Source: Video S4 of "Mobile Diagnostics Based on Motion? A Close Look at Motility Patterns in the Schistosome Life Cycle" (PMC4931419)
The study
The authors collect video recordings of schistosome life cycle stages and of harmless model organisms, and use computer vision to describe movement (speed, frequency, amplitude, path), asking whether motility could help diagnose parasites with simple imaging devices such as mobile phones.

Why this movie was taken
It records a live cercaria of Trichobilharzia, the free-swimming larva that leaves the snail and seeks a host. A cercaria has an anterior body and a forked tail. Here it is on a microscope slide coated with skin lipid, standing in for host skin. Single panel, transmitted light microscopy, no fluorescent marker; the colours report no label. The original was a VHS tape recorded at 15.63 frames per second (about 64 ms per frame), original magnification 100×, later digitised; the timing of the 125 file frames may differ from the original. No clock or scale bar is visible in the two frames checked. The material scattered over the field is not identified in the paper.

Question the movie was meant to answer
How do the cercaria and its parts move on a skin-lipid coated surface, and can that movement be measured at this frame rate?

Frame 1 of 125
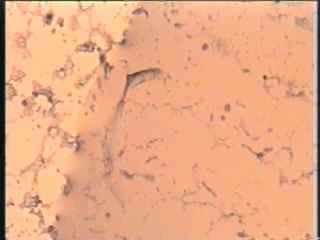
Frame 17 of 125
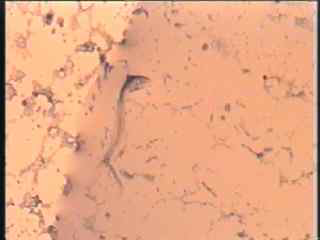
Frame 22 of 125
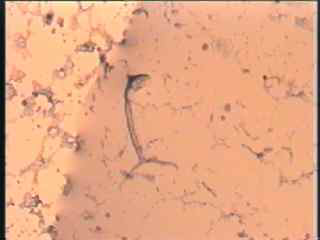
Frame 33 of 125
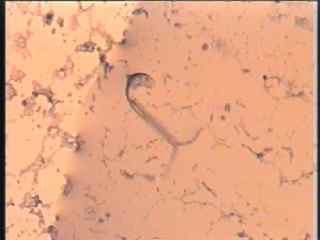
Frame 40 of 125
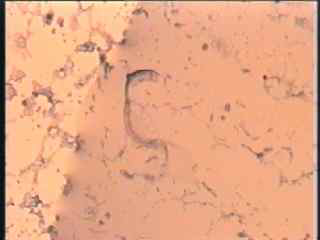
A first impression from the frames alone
A slow posture cycle of about 3 s may couple body length to tail direction beneath the fast beat. Seen: the body shortens (about frames 8-22) and the tail's mean direction then swings toward the side the front points to (18-36). The body re-extends (about 33-47) and the tail swings away (40-57). The body shortens again (59-68) and the tail swings back toward the front side (61-78). It then extends a second time (78-86) as the tail starts to move away. Tail direction seems to lag body length. The two shortenings are about 45-50 frames apart, about 3 s at the stated rate. The notes treat the two parts as largely independent, which fits the fast beat but perhaps not this slow layer. Inference: a shared slow motor programme, longitudinal muscle continuous past the fold, or a pivot at the anchor whose geometry links the two.

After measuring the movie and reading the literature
Larva's tail swings after its gripped body shortens
In one bird-fluke larva gripping a fat-coated slide at one point, the body shortened and thickened twice, and both times the tail then swung towards the side its head points to; two events cannot show whether the two movements are linked or only happened to line up.

The link between body length and tail direction is not established: random signals with the same spectrum match the correlation in 42-84 % of draws when either sign and all lags are allowed, and there are about eight effective samples. What is seen is still clear.

A single Trichobilharzia larva is held at one point for the first 86 frames. In front of that point the body twice shortens by more than a third, 33 to 20 and 30 to 19 pixels. Both times (2 of 2) the slow tail direction then swings 31-49 degrees towards the side the front points to. One full swing away follows re-extension (1 of 1); a second has only begun, 8 degrees, when the anchor lets go. Over the whole stretch the tail lags by 8 frames with correlation 0.93-0.94. A rule fitted on the first 53 frames predicts the next 33 with an error of 7 degrees, against 15-24 for naive guesses; this supports the description but is one event.

The swing is not an alias of the fast beat, which nearly stops from about frame 67 while the second swing continues. The shortening is not only tilt: the front widens by half, and the segment behind the anchor thickens and darkens. Some measurements do not fit a tidy hydraulic picture: front darkness falls in the first shortening and hardly in the second, the posterior segment stays thick during the last re-extension, and estimated volume rises 40-50 %.

The cause is untested. The two cycles differ: the first swing away is almost all distal bending, the start of the second almost all proximal turning, and the lag falls from 10-12 to 5-8 frames. A fixed programme or a rigid pivot would predict more alike cycles. In Video S3, one free S. mansoni larva measured by eye, tail direction bears no consistent relation to length, though its body-tail bend rose with length in two of three runs. It is unattached and another species, so a weak comparison. That the anchor is the ventral sucker is inferred from a dark nub.

The stated 3 s period is probably about 2.1 s: the paper's own plot of this movie spans 5 s and reaches 11 Hz, which 15.63 frames per second cannot give.

The paper plots only beat frequency (Figure 3, both files opened). The nearest opened paper, PMC4571110, already describes sucker-anchored movement of the front. What remains new is a lagged tail swing in two events of one larva: a lead, to be tested on more attached larvae with faster recording and a side view.

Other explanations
1. Two independent slow movements that lined up. For: surrogate p 0.42-0.84; about 8 effective samples; lag halves; the away swing is distal in one case and proximal in the other. Against: same order 2 of 2; held-out prediction r=0.86. Likelihood 0.5.
2. Passive mechanics (thickening posterior body stiffens or turns at the anchor and carries the tail). For: posterior thickening with shortening; proximal segment turns to the front 2 of 2. Against: away-1 is +36 of 38 deg distal bending, so a rigid pivot is not the whole cause; posterior stays thick in re-extension 2. Likelihood 0.2.
3. Shared motor programme or muscle continuous past the fold. For: lagged order 2 of 2; beat stops around shortening 2. Against: beat persists through shortening 1; differing swing composition. Not testable here. Likelihood 0.1.
4. Rolling or tilt producing both signals. For: no side view; head angle shifts at both onsets; front darkness drops in shortening 1. Against: front width rises by half as length falls. As sole cause 0.1; some contribution likely and not excluded.
5. Beat aliasing: under 0.05; the second swing runs on after the beat has nearly stopped.
Remainder: tracing error or unknown.

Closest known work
Nearest: PMC4571110 (opened): trematode trunk muscle is regionalised around the ventral sucker; the front region serves leech-like crawling and infection, with the cercaria attached by the ventral sucker while the front penetrates; the tail is called highly autonomous. Same: anchored front movement. Left as new: timing of contraction on both sides of the anchor and of the tail swing after it, in one larva.
PMC9228815 (opened): creeping with suckers, pushing and tail separation in Trichobilharzia and another avian schistosome; no kinematics.
PMC5017621 (opened): skin lipid makes S. mansoni cercariae settle, crawl and lose tails; no body-tail timing in the passages read.
PMC9062357 (opened): longitudinal muscles envelop the rounded posterior of the S. mansoni cercarial body; the passages read do not show continuity into the tail.
PMC4890892 and PMC9495596: opened, only methods passages returned; not informative.
Searches gave no paper on lag between body length and tail direction. Older behavioural papers (Feiler, Haas) were not read.

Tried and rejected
Drift: none at sampled frames 1-114. Beat alias: rejected. Tilt as sole cause: disfavoured by widening, not excluded as contributor. Rigid pivot as whole cause: rejected for away-1. Volume conservation: fails by 40-50 %, not claimed. Head-tip angle: weak link (best r 0.31).
S3, 29 frames by eye, length 67-174 px: tail direction against length at zero lag -0.34 overall (+0.29, +0.54, -0.13 in three runs); bend +0.09 overall (-0.07, +0.90, +0.59), so bend did track length at zero lag in two of three runs, mainly because the body itself curves as it extends. Lags 0-4 after interpolation: signs differ between runs; the strong negative pooled values (to -0.78) reflect slow drift of tail direction (inference).
Frames 91-125 not used: anchor released, camera moves from frame 115.

